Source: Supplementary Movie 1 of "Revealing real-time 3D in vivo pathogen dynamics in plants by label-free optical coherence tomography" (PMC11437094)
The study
The authors test label-free dynamic optical coherence tomography (OCT) for imaging pathogens in living plant tissue, mainly the lettuce downy mildew Bremia lactucae. Repeated OCT cross-sections (B-scans) are taken at one place, and the changes in signal over time are turned into a false colour.

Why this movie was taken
It accompanies the description of the contrast method. Part I has three panels: left, widefield differential interference contrast (DIC) of a germinating B. lactucae spore; middle, ordinary OCT B-scan (grey = scattering strength) of a spore on agarose gel; right, dynamic OCT B-scan (blue = 0 Hz, steady signal; green = 0.7-4.8 Hz; red = 5.5-16.4 Hz). Scale bars 20 µm. Part III is one OCT B-scan panel labelled as live imaging while moving through an infected leaf (presumably lettuce with B. lactucae; not stated), scale bar 200 µm. The content of Part II is not known here. No labels or dyes are described for these recordings. Clocks printed in seconds appear to belong to separate recordings.

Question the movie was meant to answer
What, if anything, changes over time inside a spore in DIC and in the OCT signal, and what does live OCT of an infected leaf look like?

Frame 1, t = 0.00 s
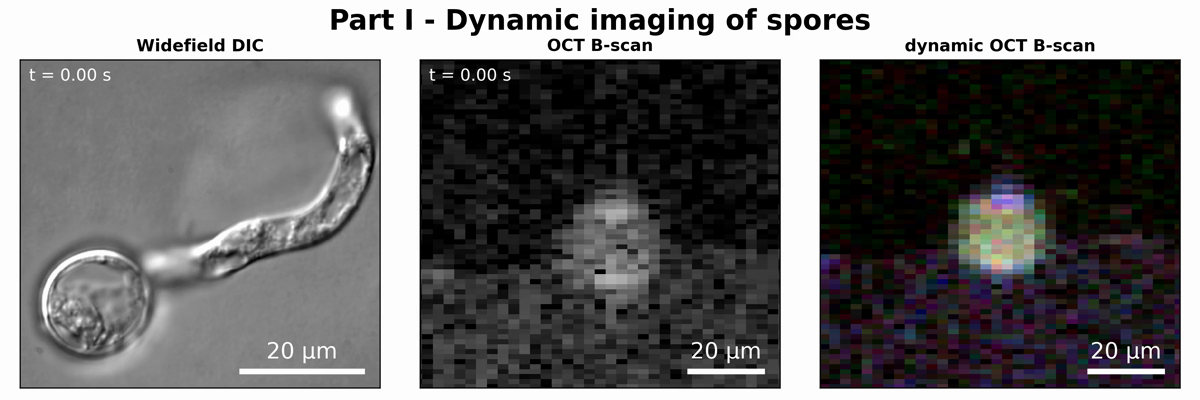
Bremia lactucae is an oomycete that can grow only on living lettuce. Its asexual spore carries the reserves for infection: on germination it pushes out a germ tube, moves its cytoplasm into it, and on a leaf normally forms an appressorium that penetrates an epidermal cell. Inside a living spore, organelles and lipid droplets are carried by the cytoskeleton and jostled by diffusion. Each moving scatterer changes the interference signal, so the experiment asks whether this traffic can mark the pathogen without a label.

The spore in DIC has already germinated. Its body, about 18 µm across, looks largely cleared, with granular cytoplasm gathered against one side, while the curved germ tube holds coarse granular contents along its farther stretch. This suggests that much of the cytoplasm has moved out and a vacuole probably fills the spore; the bright, smooth tip is likely out of focus.

In OCT, a spore on agarose scatters more strongly than the gel, but organelles are not resolved. The dynamic panel already summarises a time series: the spore's interior fluctuates in both the slow and fast bands, consistent with moving contents, whereas its upper cap is steadier, probably reflection from the wall. One DIC frame cannot yet show motion.

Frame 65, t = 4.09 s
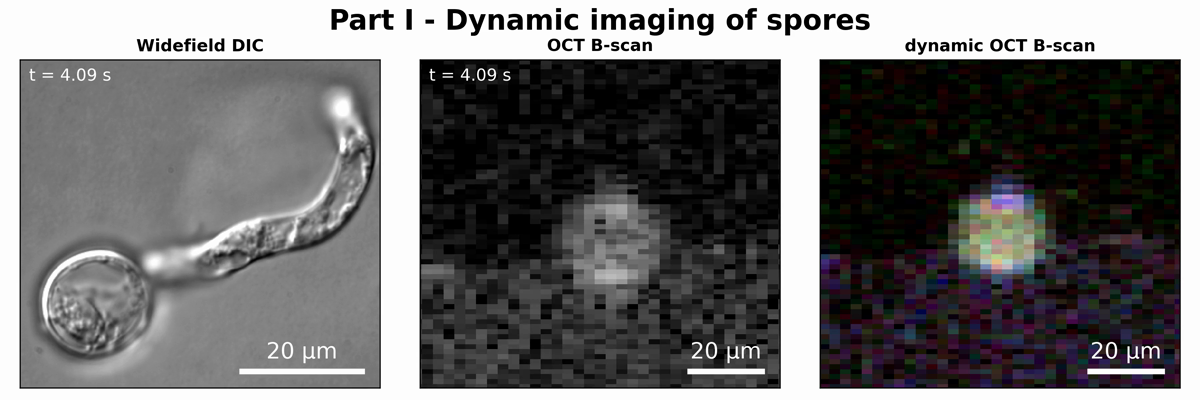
The germinated spore is streaming and rearranging its contents within seconds, without growing. In DIC, small thickenings in the thin cytoplasm between the wall and the clear region travel one way, from the crown of the spore toward the side that holds the granular heap and away from the germ tube. They cover about 2 µm by 4.09 s, at roughly 0.6 µm/s. Diffusion rarely gives such a steady one-way path, so cytoskeletal transport probably drives it. The heap keeps its place and size, while its few large granules give way to finer ones and its folds shift. The germ tube's granules also rearrange slowly, while its outline and tip stay put, as expected, since tip growth would advance only a fraction of a micrometre in this time. The wall is a fixed shell around mobile cytoplasm.

In OCT, the spore's internal speckle loses much of its resemblance to itself within about a second, whereas the gel's pattern, though noisy, does not fade over that second. Moving contents are therefore the likely cause, beyond detector noise. Bright patches at the top and bottom persist, probably reflections from the wall or the gel contact. The dynamic panel is unchanged because it is one summary, so its steadiness says nothing about the cell.

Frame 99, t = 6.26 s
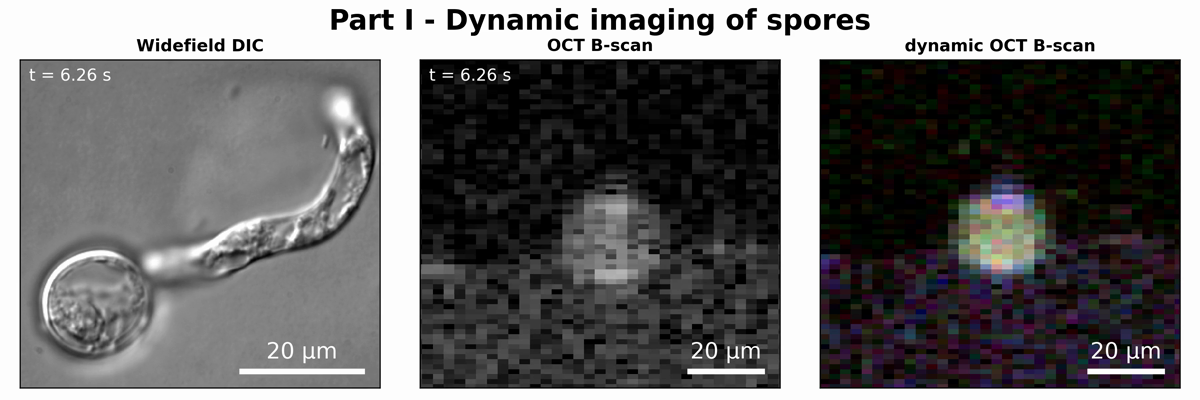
The germinated spore keeps its peripheral cytoplasm streaming, and faster than before, with no visible net export into the germ tube. In DIC, a thickening already moving along the wall covers about another 2.5 µm by 6.26 s, at roughly 1.2 µm/s, round the edge of the clear region, probably the vacuole, toward the granular heap. Near the wall on the opposite side, granules seem to drift more slowly toward the tube's base, so part of the cytoplasm may circulate, though no closed path can be followed. The heap keeps its size and place and reworks its granules. The tube's granules shift only slightly and its outline does not lengthen. This fits directed transport in the peripheral layer together with local movement in the heap. In the related oomycete Phytophthora infestans, disrupting actin stops cytoplasmic streaming (PMC5306229), so actin is a likely but untested driver here.

In the separate OCT spore, the interior speckle changes within fractions of a second, whereas DIC shows shapes changing over a second or more. The difference is expected, because organelle displacements well below a wavelength can alter interference. The upper and lower bright patches both persist; they rise by about a micrometre together with the gel, which is specimen drift rather than movement inside the cell.

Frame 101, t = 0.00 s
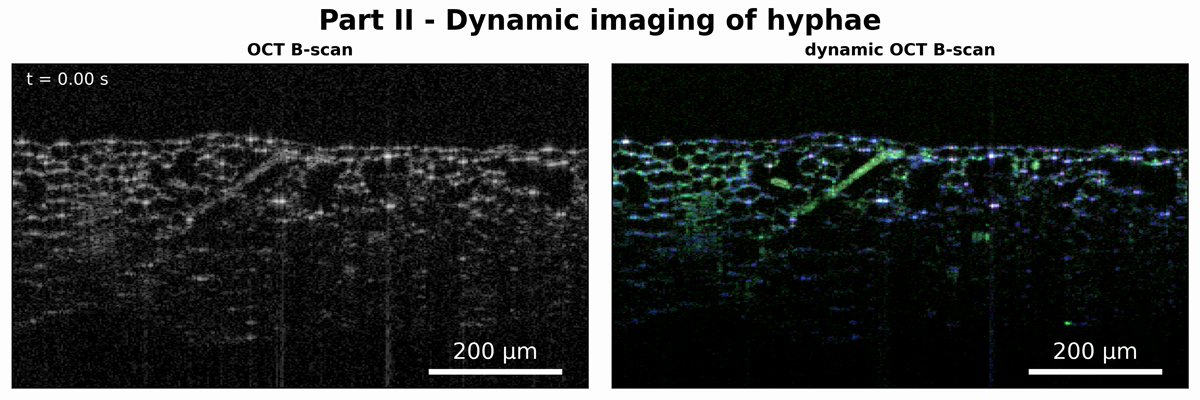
The movie now moves to a separate recording: the pathogen growing as hyphae inside a leaf, presumably lettuce. One straight hypha, roughly 15 µm thick, slants from just beneath the epidermis into the tissue for some 150 µm. A short segment nearby is probably another hypha, or a bend of the same one, crossing the section. Downy mildew hyphae are known to grow between host cells and feed through haustoria, but none can be resolved here.

In ordinary OCT, the hypha scatters little differently from the surrounding tissue. In dynamic OCT, its whole width fluctuates mainly in the slow band, probably because organelle-rich cytoplasm fills this coenocytic tube. The leaf cells are dark inside, consistent with large, weakly scattering vacuoles. Their outlines mix steady signal, likely walls, with slow fluctuation, perhaps from streaming cytoplasm or chloroplasts. Motion alone therefore does not identify the pathogen; its filled, tubular shape is also needed. This single B-scan cannot yet show movement.

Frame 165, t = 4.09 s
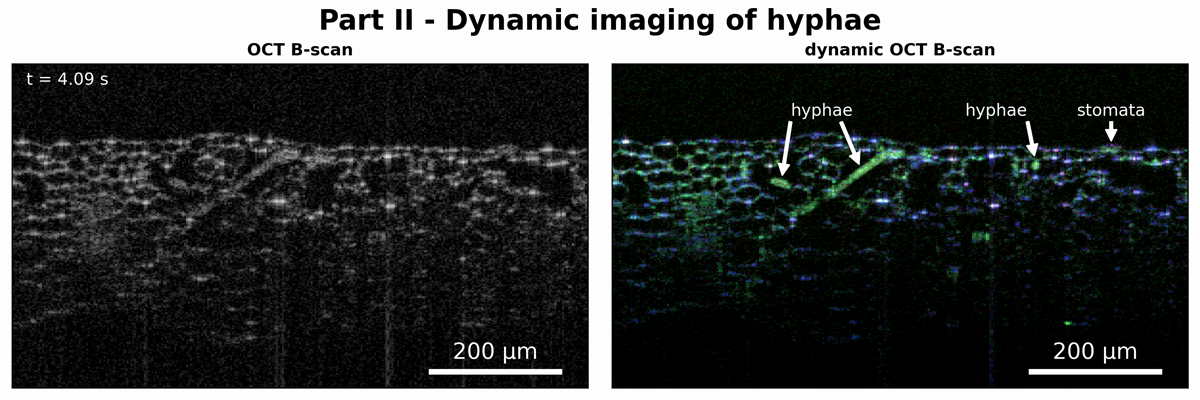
The hyphae hold their position and shape over these four seconds while their contents probably keep moving. In ordinary OCT, the long hypha's speckle regrains from moment to moment inside a fixed outline, as expected if organelles shift within a stationary wall. Detector noise adds to this flicker, so transport direction cannot be read. Extension would be far too small to see, and no tip is identified. The dynamic panel is again one unchanging summary.

The authors' labels confirm that the short segment is hyphal and add a third, a small, slowly fluctuating spot just below the epidermis, probably a hypha cut across. One section can therefore catch the same branching network lengthwise, obliquely or end-on, and a cross-cut piece is hard to tell from plant cell contents by signal alone.

A stoma is also marked in the epidermis. Downy mildews are known to send sporangiophores out through stomata, but none emerges here.

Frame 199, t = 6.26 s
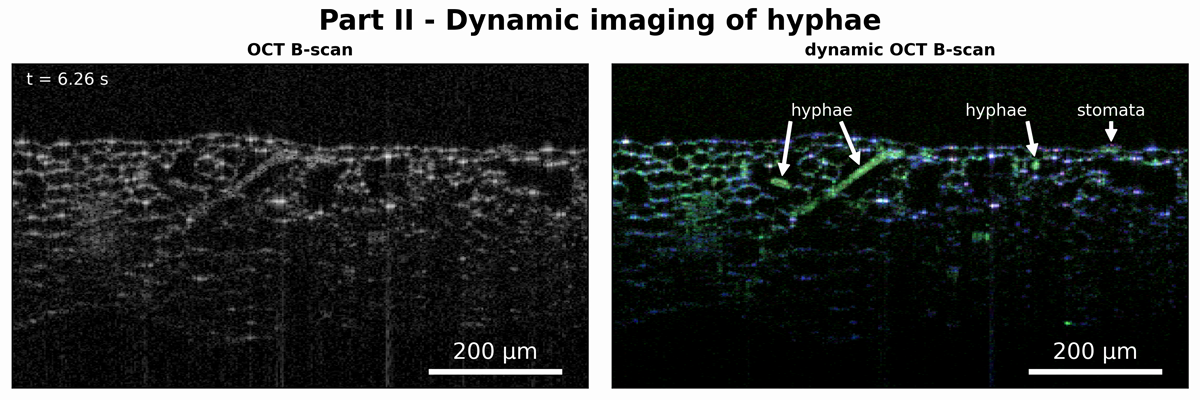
The hyphae stay in place and do not visibly grow over these two seconds, but their contents probably keep moving. In ordinary OCT, the short hyphal segment scatters about equally at 4.09 and 6.26 s, varying by less than a tenth in between, while the bright grains inside it come and go. Its material is therefore neither gained nor lost; organelles shifting by a fraction of a wavelength can turn local echoes from reinforcing to cancelling while the total stays level. The grain of the long hypha largely renews itself within about half a second, which fits the slow band that dominates both pieces in the dynamic panel.

Detector noise contributes, but does not explain everything: in the dark space above the leaf the flicker has no memory from one scan to the next, whereas hyphal grains persist over a few scans before changing. Bright leaf-cell walls and junctions keep almost the same pattern throughout, which argues against whole-leaf movement as the cause. The frames cannot separate active transport from diffusion.

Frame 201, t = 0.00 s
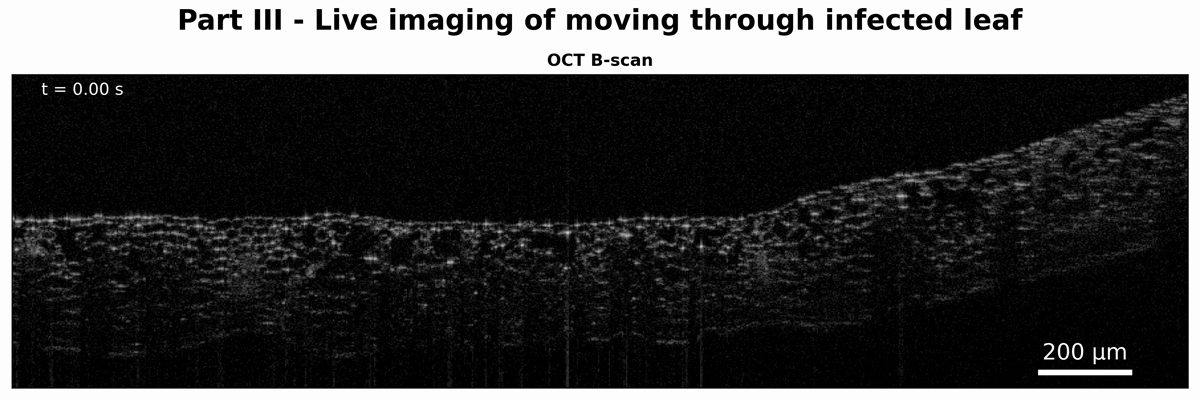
The movie now turns to a separate, much wider section of infected leaf, about 2.5 mm across, showing the host tissue through which the pathogen would have to spread. A thin, reflective epidermis covers small, dark-centred cells outlined by scattering walls and peripheral cytoplasm. Some larger dark pockets beneath it may be air spaces or large vacuolated cells. Deeper mesophyll fades as light is lost to scattering, and a faint boundary about 300 µm below the surface is probably the lower epidermis. Both surfaces rise together toward one end, so the leaf is bent rather than swollen there.

Several diffuse patches are probably minor veins, though this is a guess from their texture. No hypha can be identified with confidence: without the dynamic contrast, hyphae scatter much like plant tissue. The leaf still holds its layered architecture, as expected of a biotroph that keeps its host alive, but a single frame cannot show how heavily it is colonised.

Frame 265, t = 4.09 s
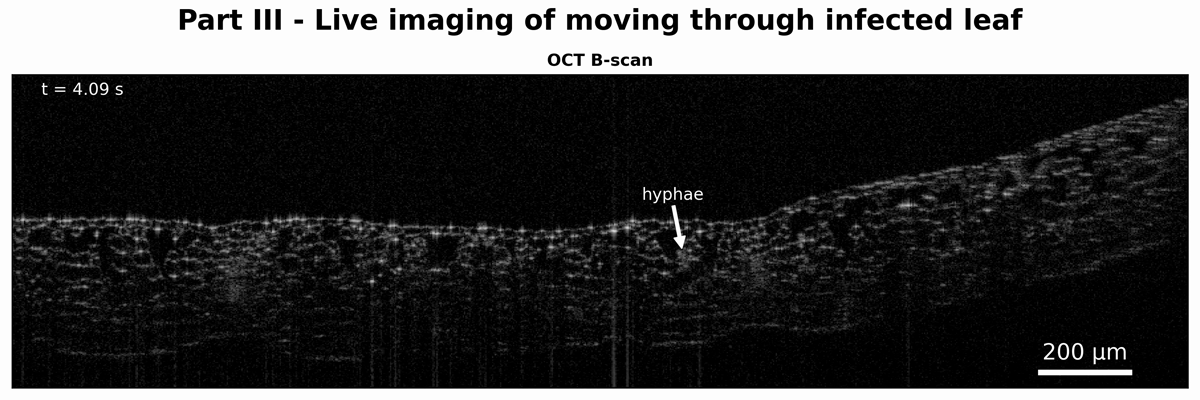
The pathogen comes into view here because the section is moving through the leaf, not because it grows into the tissue. Dark pockets beneath the epidermis open, change outline and close within a second or two as successive planes cut different cells or air spaces, so until about 3.9 s time mostly stands for position; the section then comes to rest.

From about 3.2 s the authors label hyphae, a fine-grained scattering patch roughly 60-110 µm below the surface, beside a dark pocket that is probably an air space. A faint trace may precede it at 2.7 s, and it persists at 4.09 s. At some 30-40 µm wide, it is probably a hypha cut obliquely or several together, filled with dense cytoplasm, unlike the dark-centred host cells. That placement fits intercellular growth, though the cell boundary is not resolved.

The diffuse patches I called minor veins persist through every plane, supporting elongated strands running across the section. Their texture resembles the hyphal patch, however, so brightness and grain alone cannot identify the pathogen.

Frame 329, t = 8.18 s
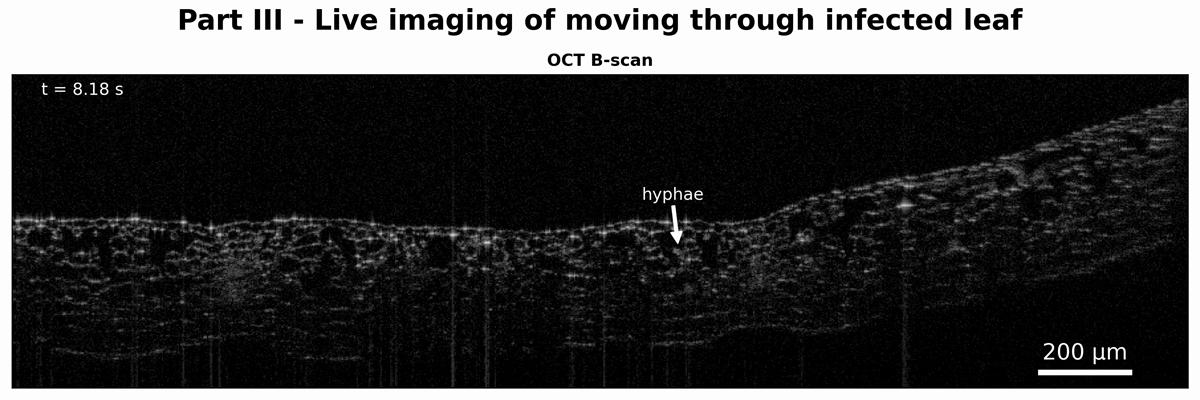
The hyphae betray themselves by moving inside while the surrounding leaf stays still, because the section rests on the infected spot for most of this interval. From 4.09 to about 7.2 s, cell outlines, dark pockets and the hyphal patch keep their places, apart from one small step of the plane near 6.3 s. Before and after that step alike, the grain of the hyphal patch fluctuates about one and a half times as strongly as equally bright host tissue. This is the contrast expected if the pathogen's dense cytoplasm carries many moving organelles, whereas host echoes come largely from fixed walls. The difference is hard to see by eye, and it does not separate active transport from diffusion. The diffuse patches I called veins fluctuate no more than ordinary host tissue, which favours veins over pathogen.

By 7.4 s, and more clearly at 8.18 s, the cells and pockets change again across the whole leaf, as expected of a new plane. The dark pocket beside the hyphae shrinks, while a smaller scattering patch remains at the authors' arrow. The hyphae probably continue into this neighbouring plane, as branching tubes would. Their altered outline reflects where they are cut, not growth or retraction.

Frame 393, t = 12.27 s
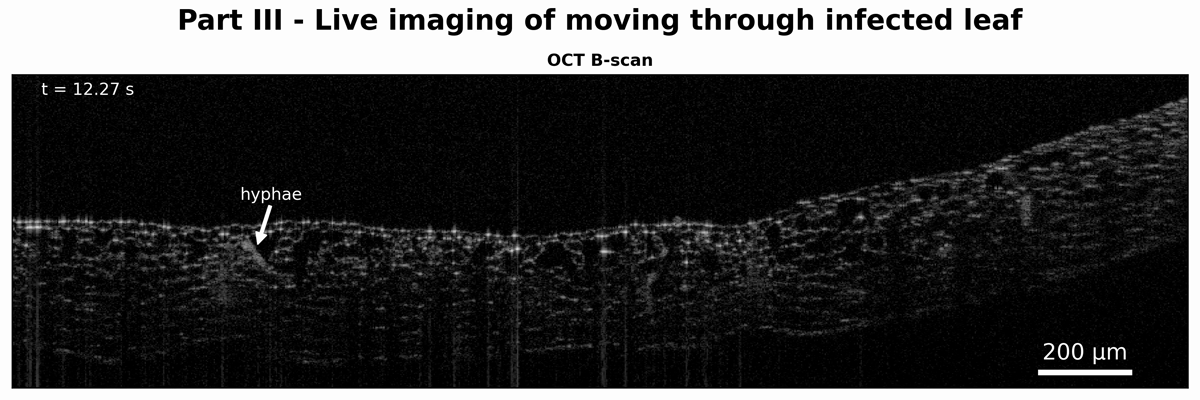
The infected leaf now reveals a second site of colonisation, roughly 0.9 mm from the first, as the section moves through more tissue. At the first site, a round filled profile about 17 µm across hangs inside a dark pocket from about 8.7 to 11.3 s while surrounding cell outlines change, consistent with a hypha cut across as it crosses an air space. A broader filled body lies beneath it at 9.6-10.3 s, and by 12.27 s an unlabelled, slightly curved strand runs steeply from about 100 to 185 µm deep nearby. These may be parts of the same branching hypha, though the link is my inference.

At the new site, a faint patch at 10.87 s becomes a slanting band by 11.50 s and is clearest at 12.27 s. This hypha, about 20 µm wide and 90 µm long, begins close beneath the epidermis and borders another dark pocket. Its smooth edge and filled interior contrast with the dark-centred host cells, and its position fits intercellular growth. Sudden appearance reflects the changing plane, since hyphae cannot extend this fast.

The band adjoins a diffuse patch I called a vein; that patch could also include pathogen. Another filled strand, unlabelled, appears in the rising part of the leaf and may be hyphal.

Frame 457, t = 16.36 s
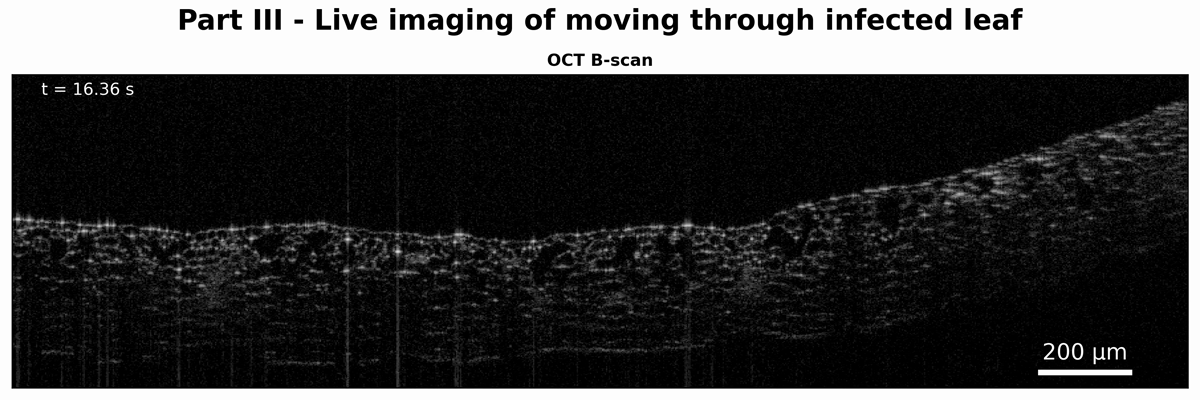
The second hypha probably runs down into the mesophyll, and the advancing section follows it until it is lost. At 12.27 s its band spans roughly 30-100 µm below the surface. By 12.91-13.55 s the upper stretch has faded and only the lower end remains, beside a dark pocket that widens. At 14.96 s a similar filled band lies about 90-160 µm deep and bends into a strand running nearly parallel to the surface. The authors' label is gone by then, so calling this the same hypha, or a branch of it, is my inference. By 15.60 s it has left the plane; nothing has retracted. A path skirting the pocket and then turning among deeper cells fits intercellular growth.

The steep, unlabelled strand near the first site stays traceable until about 13.4 s and is then lost as well. The adjoining diffuse patch outlasts the second hypha through 16.36 s, which favours a vein over pathogen. The unlabelled strand in the rising leaf disappears by about 13.5 s, so it was a local structure whose identity remains open. A small filled patch below the epidermis at 16.36 s is equally uncertain.

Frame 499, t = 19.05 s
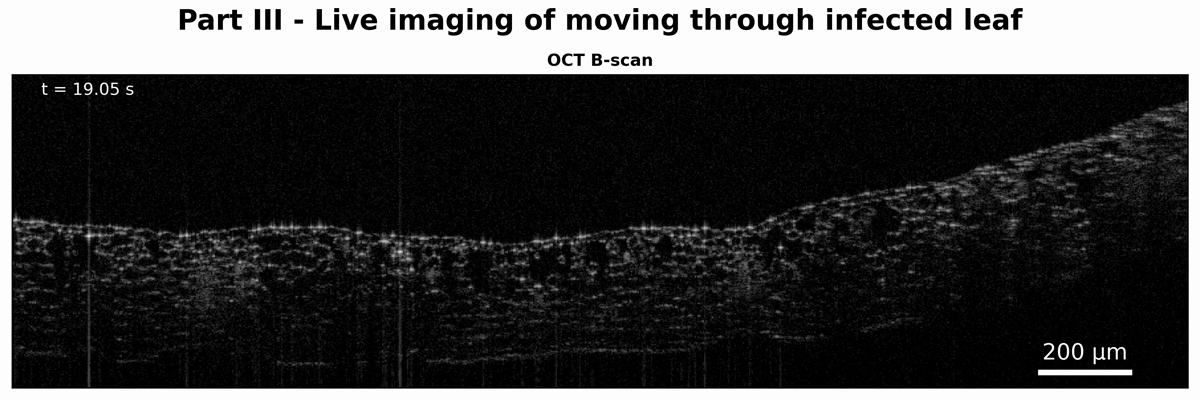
The leaf changes only because the section keeps advancing, and no hypha is labelled or confidently recognisable here. Beneath the epidermis, dark pockets narrow, divide and reopen from plane to plane. Several of them contain small rounded profiles about 20 µm across between 17.6 and 19.05 s, some filled and some ring-like. The filled ones resemble the hyphal profile labelled earlier inside a pocket, so they may be hyphae cut across as they cross air spaces; the ring-like ones could equally be spongy mesophyll cells projecting into the gap.

In the rising part of the leaf, one pocket becomes a narrow column with a bright lower edge at 17.64-18.15 s, then widens by 19.05 s. A sharp wall echo there would suit an air space, possibly a substomatal chamber, though no stoma is resolved.

The small filled patch seen at 16.36 s persists in shifting form as a bright cluster under the epidermis, so it spans several planes; it could be hyphal or host cells. The two diffuse patches continue, still favouring veins. Visible colonisation is therefore patchy within otherwise layered tissue, but ordinary OCT cannot rule out pathogen in these later planes, nor separate its internal motion from the changing section.

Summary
*Bremia lactucae* is an oomycete that feeds on living lettuce. Its spore moves reserves into a germ tube, and its hyphae then spread between host cells as multinucleate tubes without cross-walls (PMC6570648). In Part I (0-6.26 s), the germinated spore streams cytoplasm along its wall, round the clear region and toward a granular heap, at about 0.6 µm/s at first and 1.2 µm/s after 4.09 s. The heap reworks its granules but keeps its place and size, and the germ tube does not visibly grow. A separate spore's OCT speckle reshuffles within a second, while the gel's pattern does not fade over that second. In Part II (0-6.26 s), hyphae keep their shape and overall scattering while the long hypha's grain renews within about half a second; bright leaf-cell walls stay nearly constant. In Part III, hyphae are labelled from about 3.2 s, through a rest of the section from about 3.9 to 7.2 s, and at a second site around 11.3-13.4 s. They appear and vanish because the section moves through layered tissue, not because they grow. None is confidently recognisable at 19.05 s.

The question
The movie answers it largely. DIC shows the spore's contents moving, partly in one direction, while its wall stays still (0, 4.09 and 6.26 s, Part I). OCT speckle changes faster inside the other spore than in the gel beneath, and during the rest in Part III the hyphal patch fluctuates about one and a half times as much as equally bright host tissue. Organelle motion is the likely cause, but DIC and OCT show different spores and there is no killed control. The dynamic panels are single summaries, so they show no change over time. Live OCT of the leaf shows epidermis, mesophyll and patchy hyphae (Part III, about 3.2-13.4 s), but without dynamic contrast many hyphae are hard to recognise by eye.

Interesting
The visible stream along the spore's crown runs away from the germ tube, toward the heap, and speeds up. It could be one arm of a circulation that mixes the remaining cytoplasm, or a gathering of remnants before later export. The direction is clear; its purpose is unknown. Longer DIC with actin or microtubule inhibitors would test this.

The spore fluctuates in both slow and fast bands, the hyphae mainly in the slow one. Hyphal contents may move more slowly or be more crowded, but signal strength and surroundings also differ, so my confidence is low. Matched recordings of spores, germ tubes and hyphae, with and without ATP depletion, would test this.

Both labelled hyphal sites involve dark pockets, probably air spaces: one hypha appears in cross-section inside a pocket, and the other skirts one before probably running deeper. Hyphae might favour air spaces, or simply be easier to see there. With two sites, this is tentative. Three-dimensional dynamic OCT matched to confocal imaging of stained hyphae could measure it against random placement.

